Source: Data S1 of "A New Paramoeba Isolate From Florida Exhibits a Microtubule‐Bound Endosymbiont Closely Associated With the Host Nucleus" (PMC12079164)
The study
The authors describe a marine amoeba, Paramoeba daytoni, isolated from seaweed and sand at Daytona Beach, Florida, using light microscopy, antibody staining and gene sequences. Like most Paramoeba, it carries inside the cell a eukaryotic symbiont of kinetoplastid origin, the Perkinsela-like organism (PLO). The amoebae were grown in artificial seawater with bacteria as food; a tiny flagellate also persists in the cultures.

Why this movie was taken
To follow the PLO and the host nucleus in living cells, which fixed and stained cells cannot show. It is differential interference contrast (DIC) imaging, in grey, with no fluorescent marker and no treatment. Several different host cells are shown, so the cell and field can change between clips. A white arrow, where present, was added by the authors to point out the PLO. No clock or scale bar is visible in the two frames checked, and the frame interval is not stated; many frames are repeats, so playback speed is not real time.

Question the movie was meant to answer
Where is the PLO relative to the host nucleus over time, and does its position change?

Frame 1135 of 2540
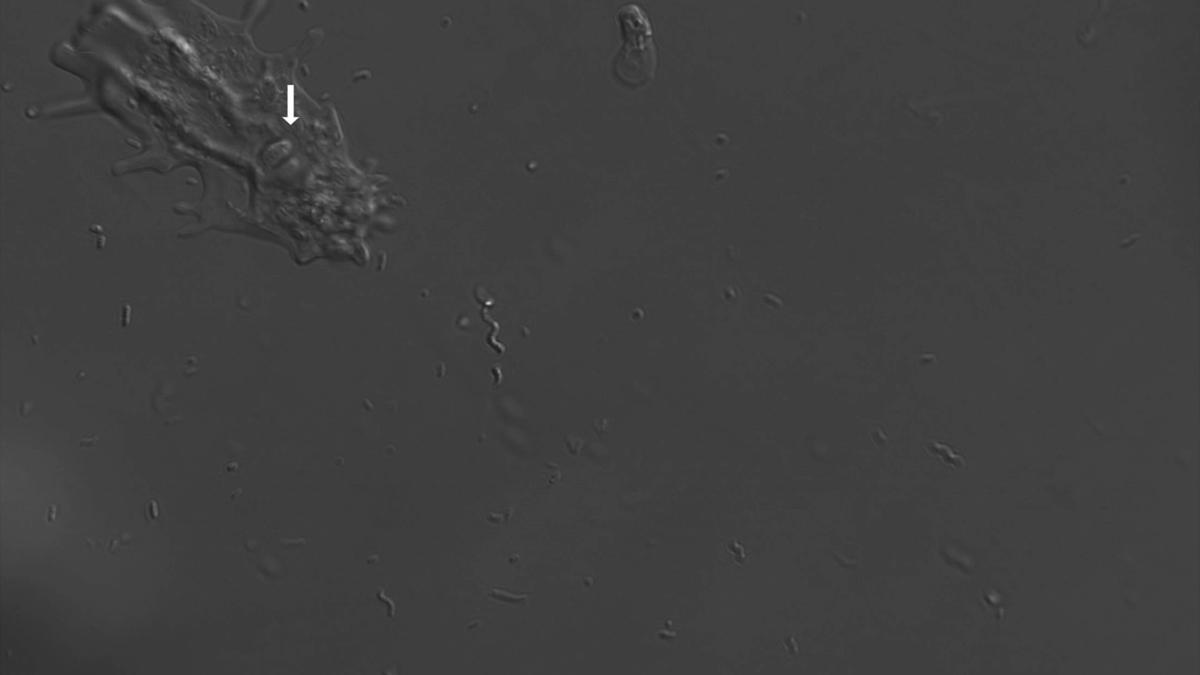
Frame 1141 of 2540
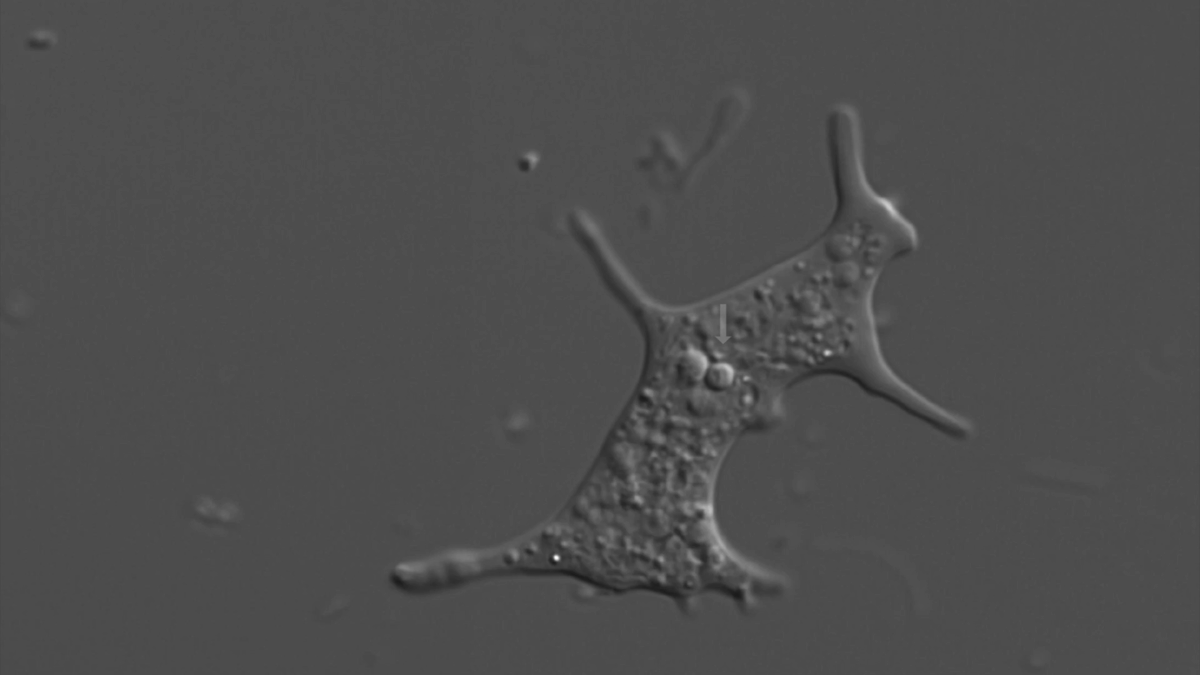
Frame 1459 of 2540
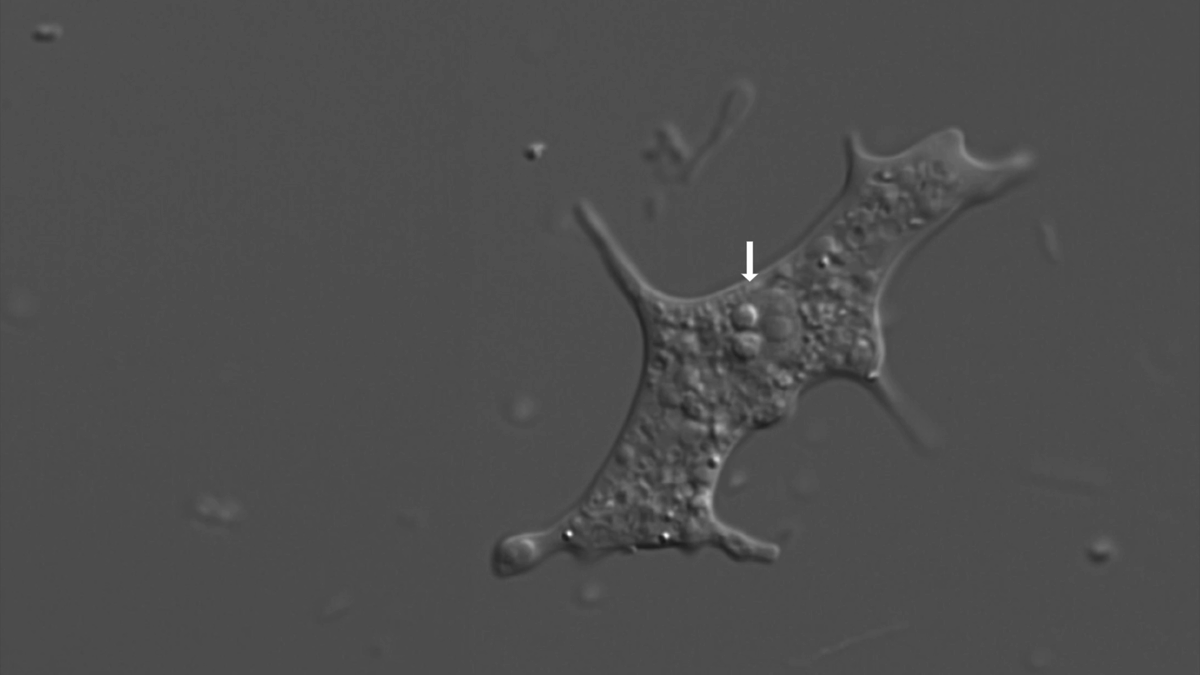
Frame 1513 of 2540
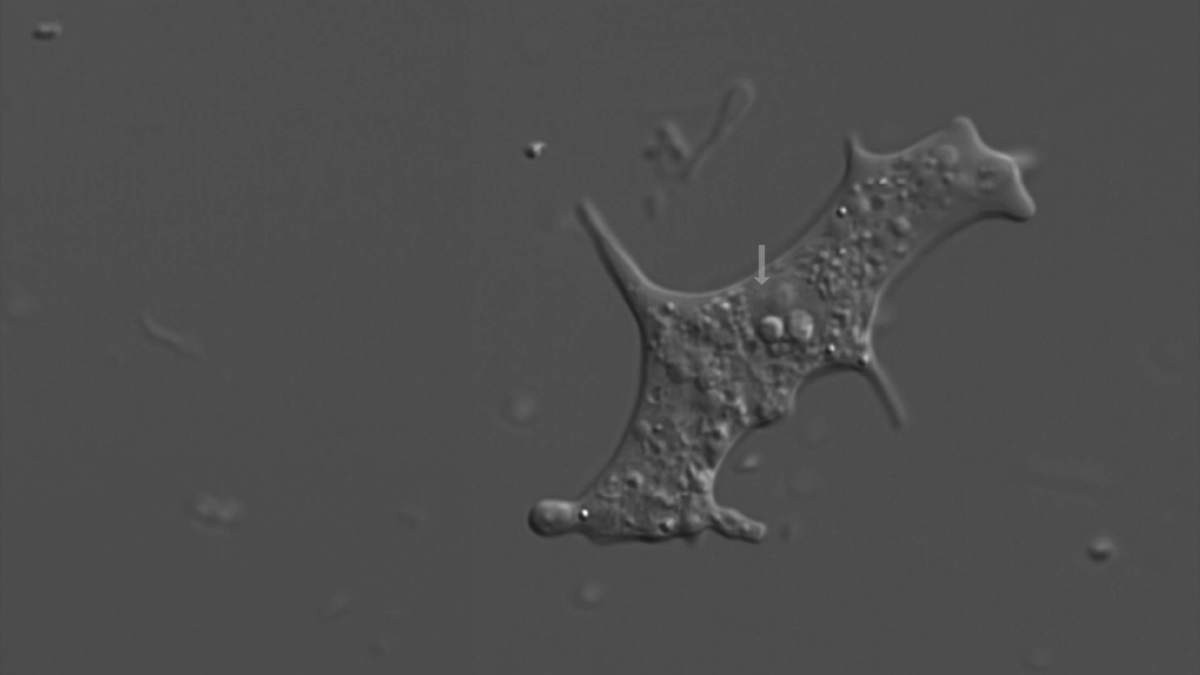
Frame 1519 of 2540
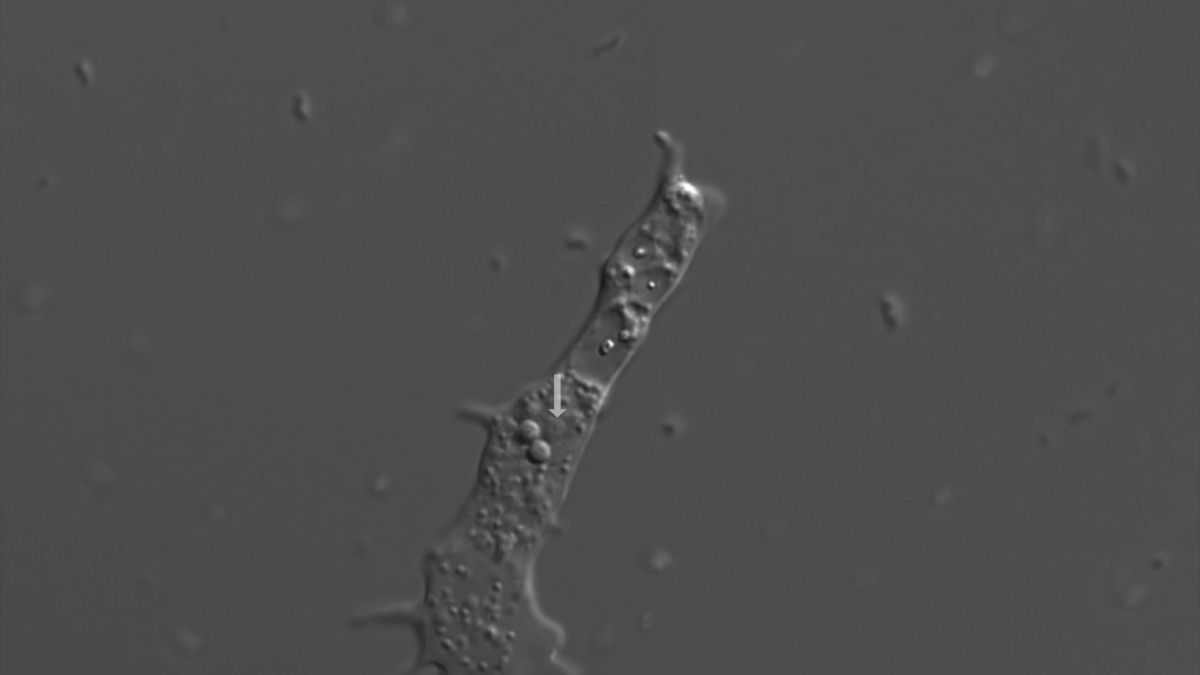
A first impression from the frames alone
PLO pair and probable nucleolus turn together through about half a turn, in a burst. Frames show the pair nearly still in the first part of the clip, then two quick turns of about a quarter each, while the arrangement of the two bodies and the pale nucleolus is largely kept. The turning coincides with extension of the front and inflow of granuloplasm. Inference: streaming shear turns a mechanically linked unit. The alternative is that the pair rolls along a still nucleus. If the link is real, the PLO would move with the nucleus, not independently through the cytoplasm.

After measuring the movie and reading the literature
Symbiont pair and nucleolus turn together
In one living marine amoeba, two internal symbionts and the pale round body of the host nucleus swing through about 200 degrees while keeping nearly the same triangle, so symbionts said to move around the nucleus might instead be turning with it, although rotation of the nucleus itself was not directly seen.

Paramoeba carries a kinetoplastid symbiont, the PLO, beside its nucleus. The first reader saw two PLOs and a pale round body turn together in one cell. No mark on the nuclear envelope can be followed in this movie, so rotation of the nucleus itself stays untested; what follows is indirect.

The turn is real. The line joining the PLOs rotates counter-clockwise by a net 205 degrees between frames 1366 and 1511, in two bursts with a small reversal between. One detail was wrong: the first part is not quiet. The pair swings 80 degrees one way and 100 back before frame 1216, then rests.

The arrangement holds. A search at every angle found the pale disc about 84 degrees clockwise from the pair axis in 45 of 54 images, including 20 of 20 during the net turn and 13 of 13 in the early swing; 9 images missed, with weak matches. Shifting the two series in time does not reproduce this agreement. The other two-PLO clip, possibly the same cell, shows a similar turn; the angle fits in 7 of 11 frames and fails in 4. Figure 2B labels this disc and its clear zone as the nucleus.

The triangle does not decide who moves. Symbionts gliding around a still nucleus would keep it too, if the nucleolus is central. Here the disc fits as off-centre, and the offset points roughly right in ten frames before the last turn and roughly up in two frames after it. That favours turning of the nucleus, but on two frames, and symbionts that push the nucleolus aside could mimic it. Residual nuclear texture could not decide, and in another cell the nucleolus looks near-central. I put joint turning near one half.

The driver is unknown. The front arm begins to extend as the net turn starts, but the early swing had no such extension. Surrounding granules showed no matching swirl. A control recovered imposed rotations up to 20 degrees but not 30, so fast or disordered flow could be missed.

The source paper reports the motion: nucleus and PLO move together, and the PLO oscillates around the nucleus without a full circle. Figure S1's caption notes a weak connection between microtubules around the nucleus and those of the PLO. It does not consider nuclear turning in the passages read. Page's inference of a physical connection is quoted in PMC5601477. What is left as new is the constant geometry through a half turn, and a competing reading of the same movie. A marked spot on the nuclear envelope would settle it.

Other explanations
(1) PLOs move around a still nucleus, as the source paper words it: about 0.4. Touching PLOs gliding this way also keep their triangle if the nucleolus is central, so the triangle, however well counted, cannot exclude it. If the nucleolus is off-centre it must be pushed to the far side by the PLOs. This is not excluded; the near-central nucleolus in the last clip (by eye) argues a little against such pushing as a rule.
(2) Streaming shear as driver of either motion: cause not shown, about 0.35. Granule matching around the pair found local rotation of at most 1.8 deg per step, against up to 41 deg for the pair; correlation r = -0.29, wrong sign. Positive control: imposed rotations of 2-20 deg were recovered (18-19 for 20), but at 30 deg the method returned near zero, as it did for most unrelated frames, where most patches also passed the threshold. So a coherent swirl up to 20 deg per step is argued against, while faster or disordered flow is not. For shear: pair step size correlates with local displacement (rho 0.39) and front growth coincides with the net turn.
(3) Identity swap: about 0.03; sizes differ and steps are 41 deg or less. Less secure in the second clip.
(4) Stage rotation, splice or repeats: about 0.01.
(5) Out-of-plane tumbling contributes: likely slightly (focus change 1391-1416).

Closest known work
PMC5601477 (opened at passages), nearest for the link: quotes Page that the parasome 'was always so close to the cell nucleus and followed its movements so faithfully that a physical connection between the 2 must be assumed'. Rotation is not mentioned in the passages read.
PMC12079164 (source, opened): same motion, described as PLO movement around the nucleus.
PMC9179490 (opened at passages): Dictyostelium centrosome repositioned beside the nucleus within seconds; no symbiont.
PMC12387757 (abstract opening only): nuclear rotation in epithelial cells.
LEFT AS NEW: only the measured constant geometry through a half turn, and the alternative reading that nucleus and PLOs rotate as a unit.

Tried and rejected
Granule swirl as a driver test: the positive control works to 20 deg and fails at 30 deg, and unrelated frames also pass the match threshold, so it is only partial evidence. Residual nuclear texture rotation: inconclusive. Nuclear circle fits before 1426: unreliable. Nuclear zone in the second two-PLO clip: envelope too unclear to measure nucleolus offset. Last clip: nucleolus near-central by eye, little turning. Stripe in the large PLO: confounded by DIC shear, not used. One-PLO clips 1-3: not tested.

